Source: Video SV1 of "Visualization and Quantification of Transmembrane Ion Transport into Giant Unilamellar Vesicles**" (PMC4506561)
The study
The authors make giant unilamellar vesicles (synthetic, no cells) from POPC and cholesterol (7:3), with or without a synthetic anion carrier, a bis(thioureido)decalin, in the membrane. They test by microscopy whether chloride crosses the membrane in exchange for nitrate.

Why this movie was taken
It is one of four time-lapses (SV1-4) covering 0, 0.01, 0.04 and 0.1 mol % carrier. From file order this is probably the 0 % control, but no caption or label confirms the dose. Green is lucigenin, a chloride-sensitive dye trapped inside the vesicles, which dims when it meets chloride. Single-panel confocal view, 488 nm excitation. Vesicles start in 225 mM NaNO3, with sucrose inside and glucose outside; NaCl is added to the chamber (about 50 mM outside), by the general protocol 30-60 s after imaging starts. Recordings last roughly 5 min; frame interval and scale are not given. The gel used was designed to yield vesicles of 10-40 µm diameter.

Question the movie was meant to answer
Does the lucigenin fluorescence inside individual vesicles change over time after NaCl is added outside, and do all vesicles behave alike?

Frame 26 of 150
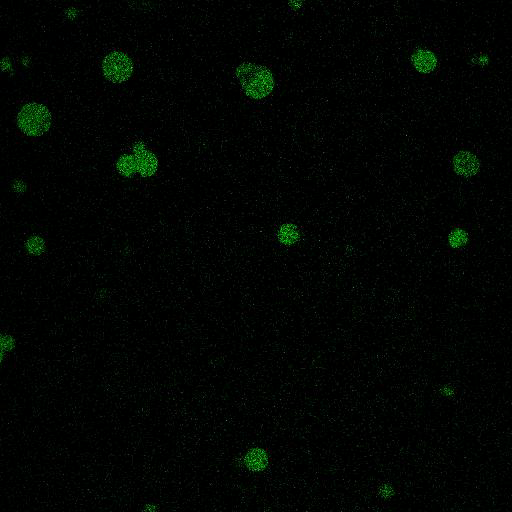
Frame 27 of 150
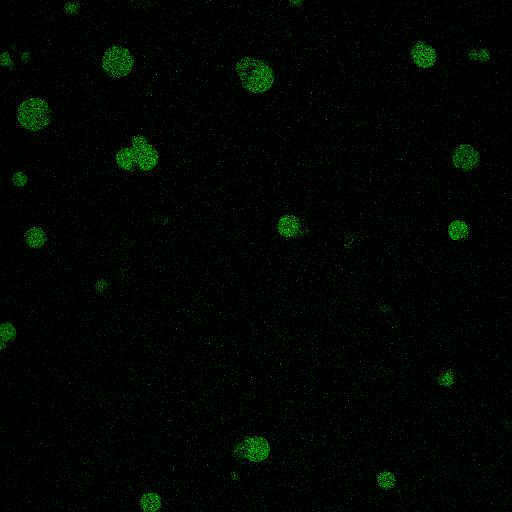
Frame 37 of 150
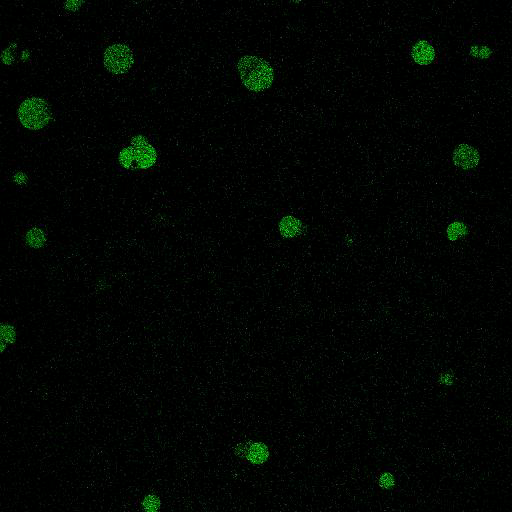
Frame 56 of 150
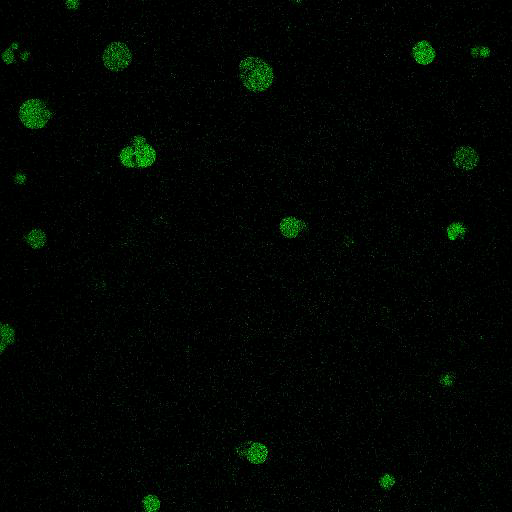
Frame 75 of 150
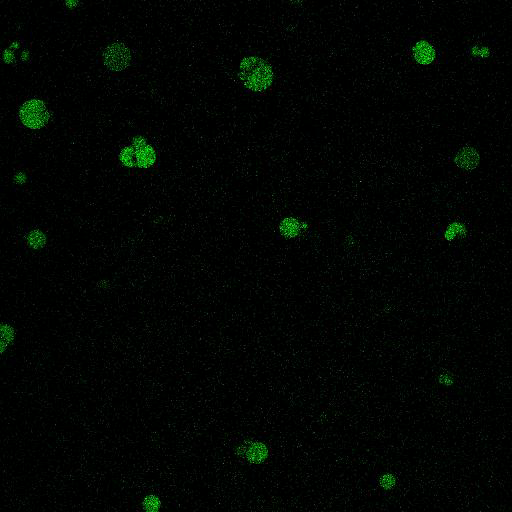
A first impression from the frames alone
Vesicles shrink more than 50 mM NaCl should cause, and do not refill. In the frames, several vesicles narrow by roughly 10-16% in diameter, brighten and stay narrow to the end. If they stay spherical, that is about 27-41% of their volume. Ideal osmosis predicts less: 225 mM NaNO3 gives about 450 mOsm, and 50 mM NaCl adds about 100. Even without counting sucrose, volume should fall by only about 18% (6-7% in diameter). Inference: the vesicles sit in a denser, poorly mixed salt layer on the chamber floor, were already out of osmotic balance, or are cut away from their equator. Matching brightening makes focus alone unlikely. If a salt layer is the cause, the chloride gradient driving transport is not the nominal one and may differ between movies.

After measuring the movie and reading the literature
Vesicles over-shrink after salt, then partly refill
When salt is added, settled artificial vesicles lose more water than the stated dose should remove, and in a 20-minute recording with an ion carrier 22 of 22 measurable vesicles slowly swelled part of the way back, as if salt first pools on the chamber floor and then spreads.

What is missing comes first: nobody measured salt at the chamber floor, and no carrier-free recording lasts beyond five minutes. The shrinkage is seen; its cause is inferred.

The movie is the carrier-free control (Fig. S1). In it 11 of 12 fitted vesicles narrow after salt is added and one does not. Much of the narrowing of small vesicles is false: a focus shift narrowed them just as much beforehand. Of four vesicles insensitive to that shift, three shrink by 9-13 % in diameter, losing 26-35 % of volume. The authors' own osmolality step, 378 to 473 mOsm/kg, predicts 20 %, or 14 % once sugar is counted.

Trapped dye should concentrate as water leaves. It confirms excess loss in five of 12 vesicles; the other seven show less, some because they are quenched, others without explanation. The largest clean vesicle gives 35 % by diameter but 27 % by dye. The excess in this movie is therefore real but less certain in size than the first reader implied.

Other movies are stronger. In the 20-minute 0.01 % carrier movie, 23 of 23 vesicles lose over 20 % of volume (median 36 %), and 22 of 22 still measurable then widen again. Nine large ones go from 65 % of volume at two minutes to 84 % at 19 minutes, near the 86 % expected in a mixed well. Large and small vesicles return alike, which speaks against focus drift. Membrane-dye rings shrink and partly recover in two more movies, so quenching does not create the effect; artificial dimming barely moves the fits.

The likely reading is that dense 1 M salt pools around settled vesicles and spreads over about eight minutes. Against it: in the control only three of 12 refill significantly and three or four keep narrowing; a few carrier vesicles recover beyond the predicted size; and every clear return is in membranes with carrier, so slow salt entry remains open. A smaller well volume could explain the excess, not the return.

The paper already reports shrinkage: Fig. S15 shows one vesicle at 21, 17, then 18 um, and Fig. S1 plots the brightening. Figs S1-S11 and 1-4, now all viewed, plot fluorescence, never diameter over time, and the rate fits assume 50 mM chloride. Unstirred layers are a known concern in later vesicle work. What remains new is a practical caution about this assay's driving gradient, not new biology. A 20-minute carrier-free movie with free dye at the floor would decide.

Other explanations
(a) Slow net salt entry refills carrier vesicles: Cl-/NO3- exchange is osmotically neutral, so Na+ must enter too; but every clear return is in carrier membranes and some exceed the nominal size. Not excluded; 15 %. It would not explain the excess loss.
(b) Well held less than 500 uL, so NaCl really higher: fits similar minima in sd3, sd4, sd5 (large single vesicles mostly V 0.62-0.67), not the return; 12 % as main cause, may contribute.
(c) Focus/section height: main cause for small floor vesicles in the control. Not for large left or right-dim, unchanged by the focus excursion. In sd3 return factors are alike in large and small vesicles (1.094, n = 12, including the failed fit; 1.074, n = 11), whereas a focal drift should act most on small ones; 5 %.
(d) Prior osmotic imbalance: diameters in sd3 are near steady before addition (0.997); 3 %.
(e) Edge-fit bias from dimming: thinning to 15 % moved the fit by 0.1 px or less in 8 of 9 and 0.7 px in one; not enough for 1.5-3 px.

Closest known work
Nearest: PMC4506561 (source, opened): same shrinkage and a small rebound in one carboxyfluorescein GUV over 80 s. Left as new: the excess over the paper's own osmolality step, and the minutes-long partial return counted in many vesicles. PMC10859933 (opened at passages): hypertonic deflation of settled sucrose-filled GUVs at fixed area, with budding; no salt-pooling overshoot in the passages read. PMC9620405 (opened at passages): K+ transport in GUVs under perfusion, shows the unstirred layer is not limiting and keeps osmotic differences small; the concern is therefore known. PMC12686261 (review, opened at passages): cites the source method; no remark on pooled salt in passages returned. Search limited to openly licensed papers.

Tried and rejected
Duplicate frames (none) and saturation (negligible), a check. Global gain change: against it, one vesicle keeps size and brightness. Focus: accepted for small control vesicles, rejected for large left and right-dim. Dimming bias: thinning test. Failed fits discarded: sd6 rings 'pairlower', 'topleft', 231,250 and 13,29; sd7 ring 333,244; sd3 vesicle 436,107 at the end. Two sd7 results disagree: vesicle 72,276 ring shows almost no return (18.6 to 19.0 px) and 234,167 has bright membrane contaminating its green fit. Onset times (62-110 s) do not simply follow diameter; front arrival and lamellarity could not be separated.

